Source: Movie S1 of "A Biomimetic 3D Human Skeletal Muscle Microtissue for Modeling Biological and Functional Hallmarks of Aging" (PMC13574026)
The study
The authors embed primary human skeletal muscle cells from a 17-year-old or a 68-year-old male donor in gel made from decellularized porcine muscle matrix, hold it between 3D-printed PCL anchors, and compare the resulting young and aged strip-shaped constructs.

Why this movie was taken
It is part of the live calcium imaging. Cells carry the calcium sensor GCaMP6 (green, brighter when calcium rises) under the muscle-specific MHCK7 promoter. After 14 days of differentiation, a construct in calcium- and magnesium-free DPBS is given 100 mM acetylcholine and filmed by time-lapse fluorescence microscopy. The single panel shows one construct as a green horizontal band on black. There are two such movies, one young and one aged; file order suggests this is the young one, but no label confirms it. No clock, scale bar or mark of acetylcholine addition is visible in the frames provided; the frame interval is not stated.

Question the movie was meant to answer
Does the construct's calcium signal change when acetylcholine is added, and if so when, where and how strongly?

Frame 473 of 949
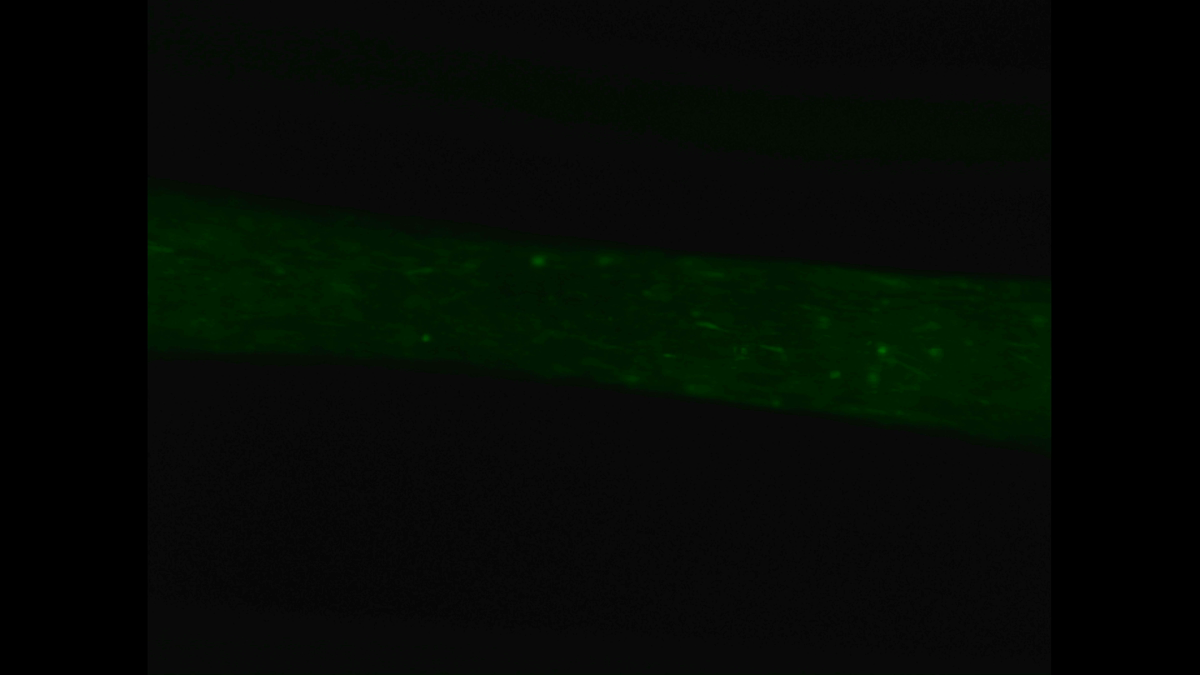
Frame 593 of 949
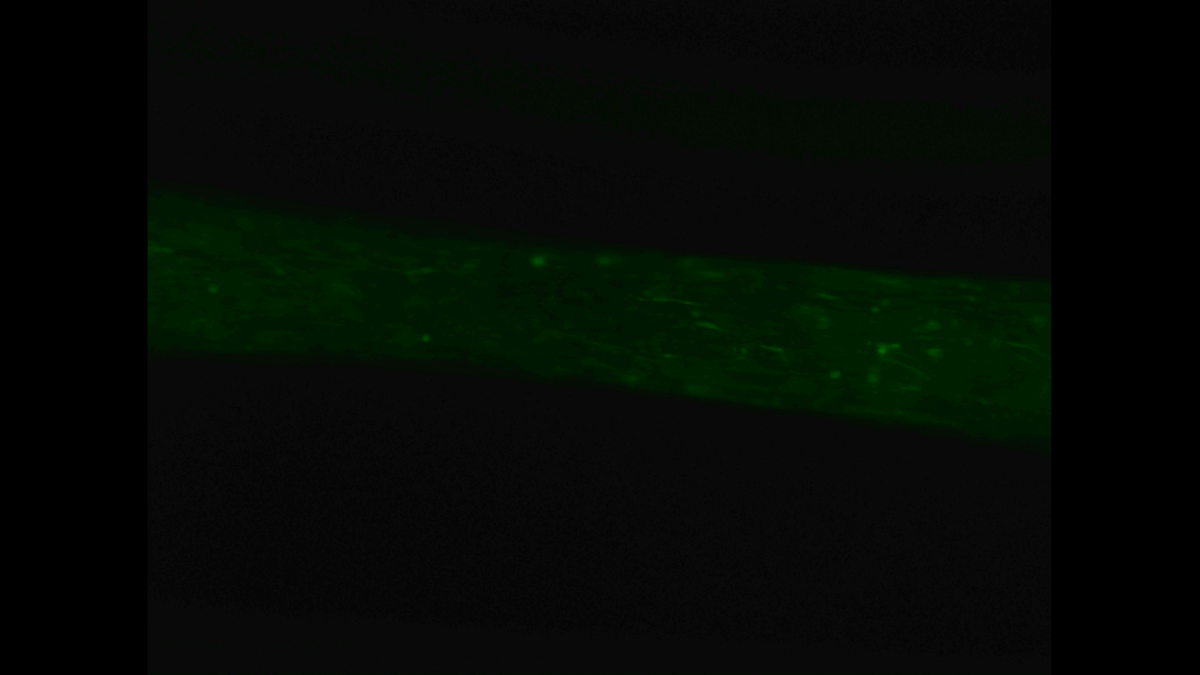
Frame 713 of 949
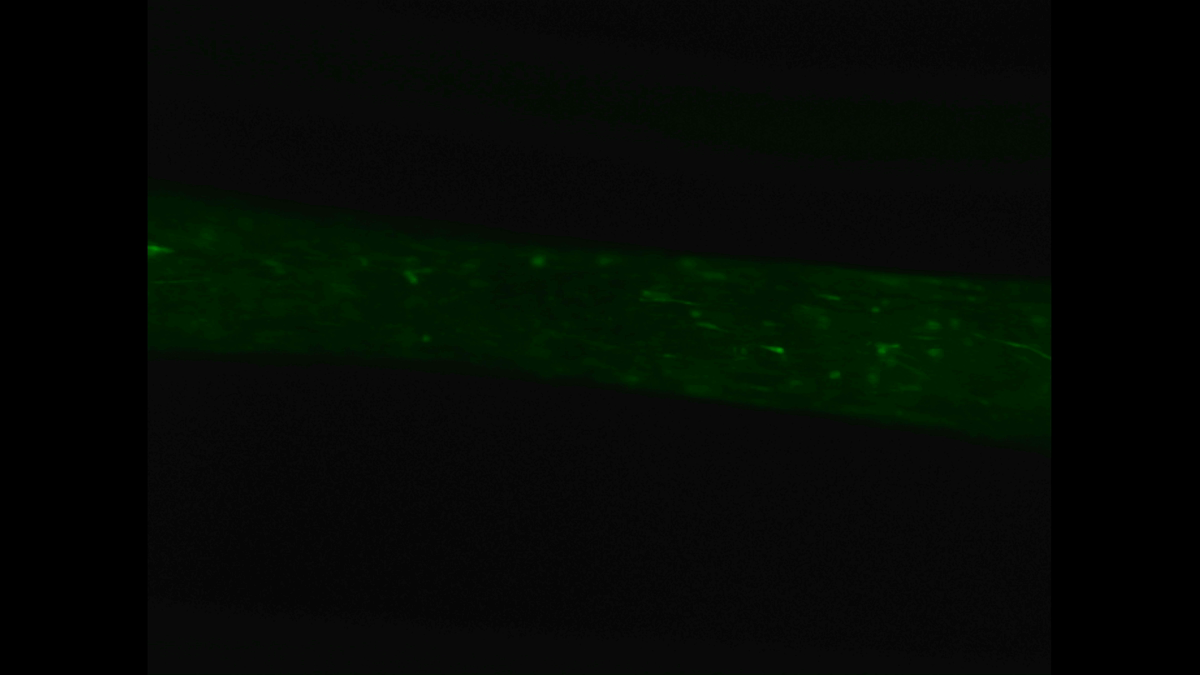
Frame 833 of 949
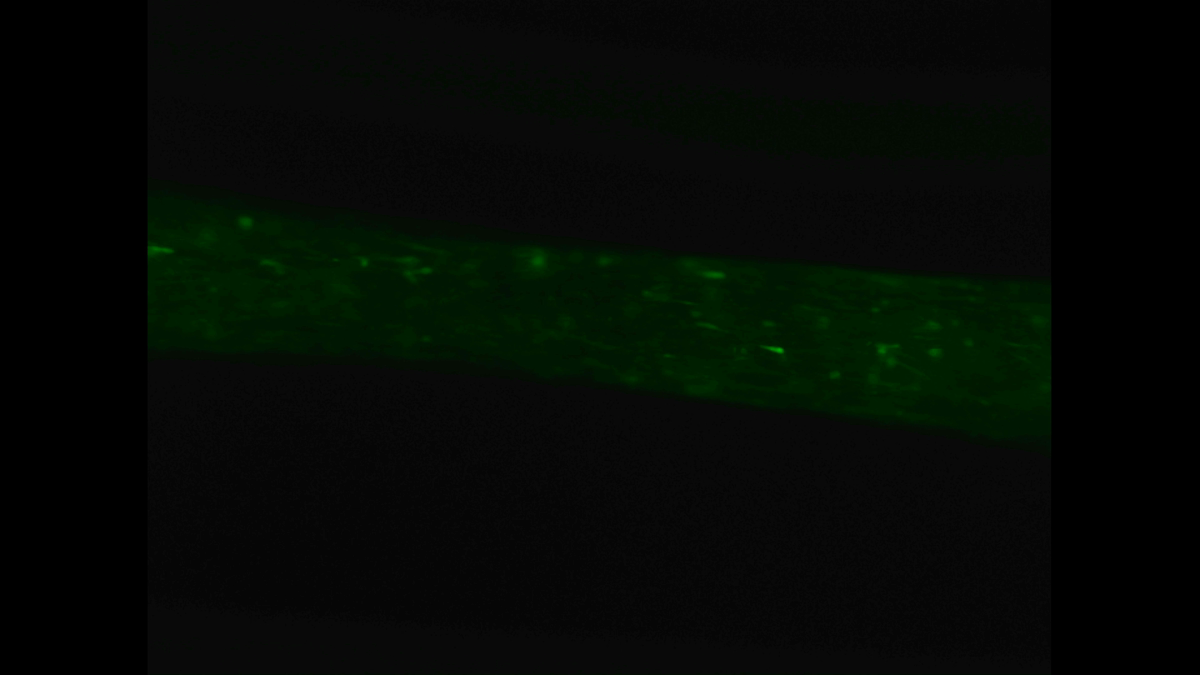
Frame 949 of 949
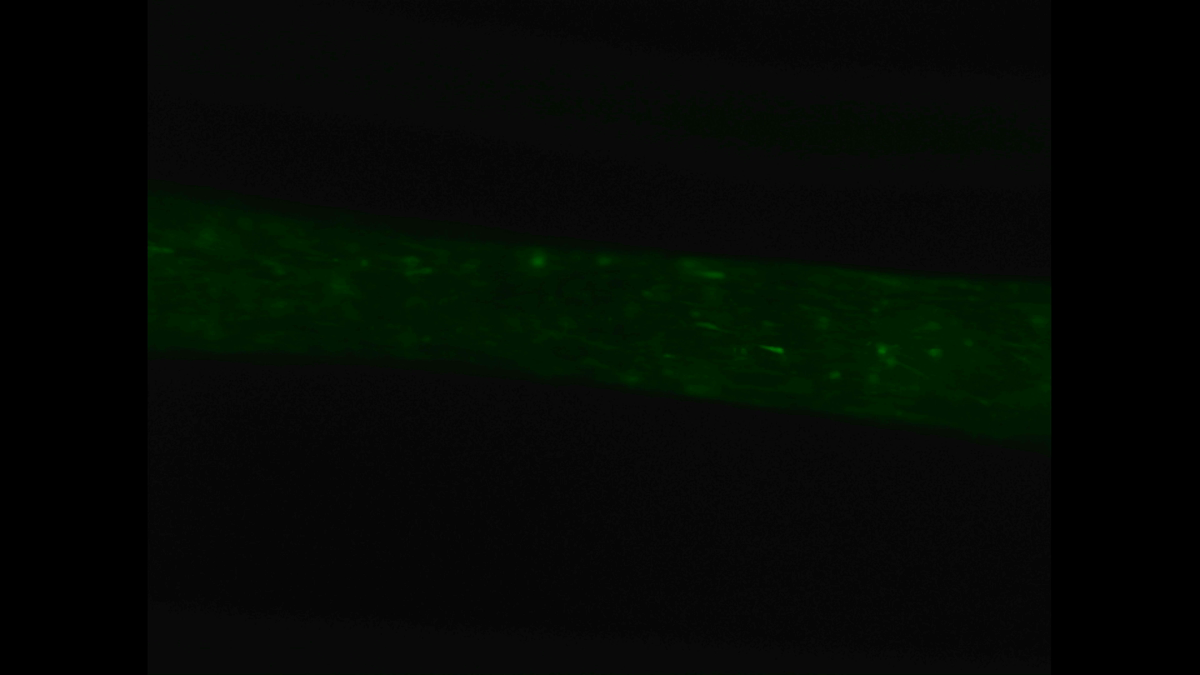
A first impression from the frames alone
Late, one-by-one recruitment of elongated cells, hundreds of frames after the acetylcholine label. Seen: no tissue-wide rise occurs during the labelled frames 161-231. From about 513, separate streaks brighten on their own schedules. The active share grows to nearly 5% around 817, then falls. Known: nicotinic excitation-contraction coupling acts within milliseconds, so a slow, staggered onset is not what direct receptor-driven depolarization would give. Inference: the late rises may be a second process rather than the acetylcholine response itself. Candidates are slow stress from the 100 mM dose, loss of external calcium and magnesium destabilizing membranes, or slow drug penetration.

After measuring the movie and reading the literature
Older-donor muscle cells light up late, individually
In one lab-grown muscle strip from a 68-year-old donor, acetylcholine caused no visible immediate calcium rise, and hundreds of frames later 49 scattered spots and fibres brightened at different times, while the one young-donor strip brightened at once and showed no late events.

What cannot be tested comes first. These files hold one aged and one young recording, with no vehicle, blocker, osmotic or normal-calcium control and no stated frame interval. The cause of the late events is therefore inference.

The observation is real. The movie is titled as the aged strip; its companion is the young one. Within the acetylcholine label, no aged pixels become more than 20% brighter, while the same test finds 4.8% in the young strip. In the aged strip the bright share is still 0.03% at frame 401, then climbs to 3.9% at 841 and falls to 2.2% at 949. After merging peaks that lie on one fibre, 49 units remain: 49 of 49 peak after frame 433, with half-rises spread from 420 to 819. With the same threshold, 54 of 57 young units peak by frame 300 and none after 433. Enlarged frames show fibres, and some round spots, brightening beside unchanged neighbours. Drift of about one pixel, saturation and cuts do not explain this.

Some measurements cut against a tidy story. One spot switches on at 283, well before the wave, and darker pixels also increase to 6%. A right-to-left and upward order hinted at a drug front, but it weakened from 23% to 15% of variance on merging (permutation p=0.024), and distance from the strip edge matters little.

The first reader's stress reading is neither supported nor excluded. A stagger of hundreds of frames is not direct receptor kinetics. Yet the young strip, in the same stated dose and buffer, shows no late wave, so stress would have to be specific to this construct. I favour a delayed, weak, poorly synchronised drug response, at about 45%, with a separate slow process at 30%.

The paper already reports the main fact: aged constructs respond more slowly and weakly, 120 s against 20 s, n=4, citing these movies. Its calcium text does not describe individual cells joining at different times. Figure 5 was not available; supplementary Figures S3 and S4 were viewed, S1 and S2 read by legend, and none concerns calcium. On a shared clock the movies' peak delays would differ about 16-fold, not 6-fold; without frame intervals that is only a question for the authors.

The nearest other work, PMC4337710, shows a tubocurarine-sensitive acetylcholine calcium signal in human myobundles. Cultured human myotubes can depend on calcium entry for cholinergic responses (PMC13264364), which makes calcium-free buffer an awkward choice. What remains new is a detail of one movie: the aged delay is made of sparse, staggered units.

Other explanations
1. Slow second process not driven by nicotinic receptors (osmotic/high-dose stress, calcium- and magnesium-free buffer, damage): 30%. For: 0 of 49 units early, staggered onsets, slow humps, some round spots. Against: 0 of 57 young units do this late in the same stated conditions, so it would have to be specific to this construct; most humps fall again.
2. Mainly late or uneven drug arrival in this recording: 15%. For: right/lower part earlier, permutation p=0.024. Against: a plane explains only R2 0.15 after merging (0.23 before); time against distance from the edge is weak (rho -0.27, p=0.05); authors report a delay with n=4.
3. Spontaneous activity unrelated to the drug: 8%. For: one spot switching from 283. Against: near silence from 233 to about 435, then a population rise and fall. No long pre-drug baseline exists to test it.
4. Imaging artefact: 2%. Against: isolated humps far above noise beside unchanged neighbours, and they survive drift correction.

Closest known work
Nearest: PMC13574026 (source, opened): same movies, same delay already reported. Left as new: only that in this one aged movie the late signal is made of sparse units joining at different times, with none early.
PMC4337710 (opened): human MHCK7-GCaMP6 myobundles, bolus acetylcholine (100 mM in a legend, 10 mM in the text), tubocurarine-sensitive, in Tyrode's solution; no aged comparison or late stagger in passages read; its video runs 75 s.
PMC5760720 (opened): stem-cell-derived bundles, 10 mM acetylcholine transients; no stagger in passages read.
PMC13264364 (opened): 2D human myotubes; carbachol calcium rise reduced by tubocurarine, abolished by benidipine; relevant because the buffer here lacks calcium.
PMC9282836 (opened): old-donor myobundles lack a synchronous contraction to electrical stimulation; similar theme, different readout.
PMC11961898 (not opened): review of ageing and muscle calcium channels.

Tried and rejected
Drift, splices, saturation and label overlay as causes. Background-subtracted whole-band dF/F0: not used, dark background moves in integer steps and makes false jumps. First-frame ratio under titles: text-contaminated. Edge-to-core order: weak. Neighbour-to-neighbour spread: p=0.017 raw, p=0.13 after removing the position trend. The position trend itself shrank from R2 0.23 to 0.15 when peaks on one fibre were merged, so I lowered the drug-front argument. Young peak counts depend on normalisation and threshold (129; 88 peaks or 57 units), but none is late in either. Some single peaks beside the strip edge (x635) or toggling (x285) look like steps and are not relied on. Searches found no report of late staggered recruitment, but they cover titles and abstracts only.

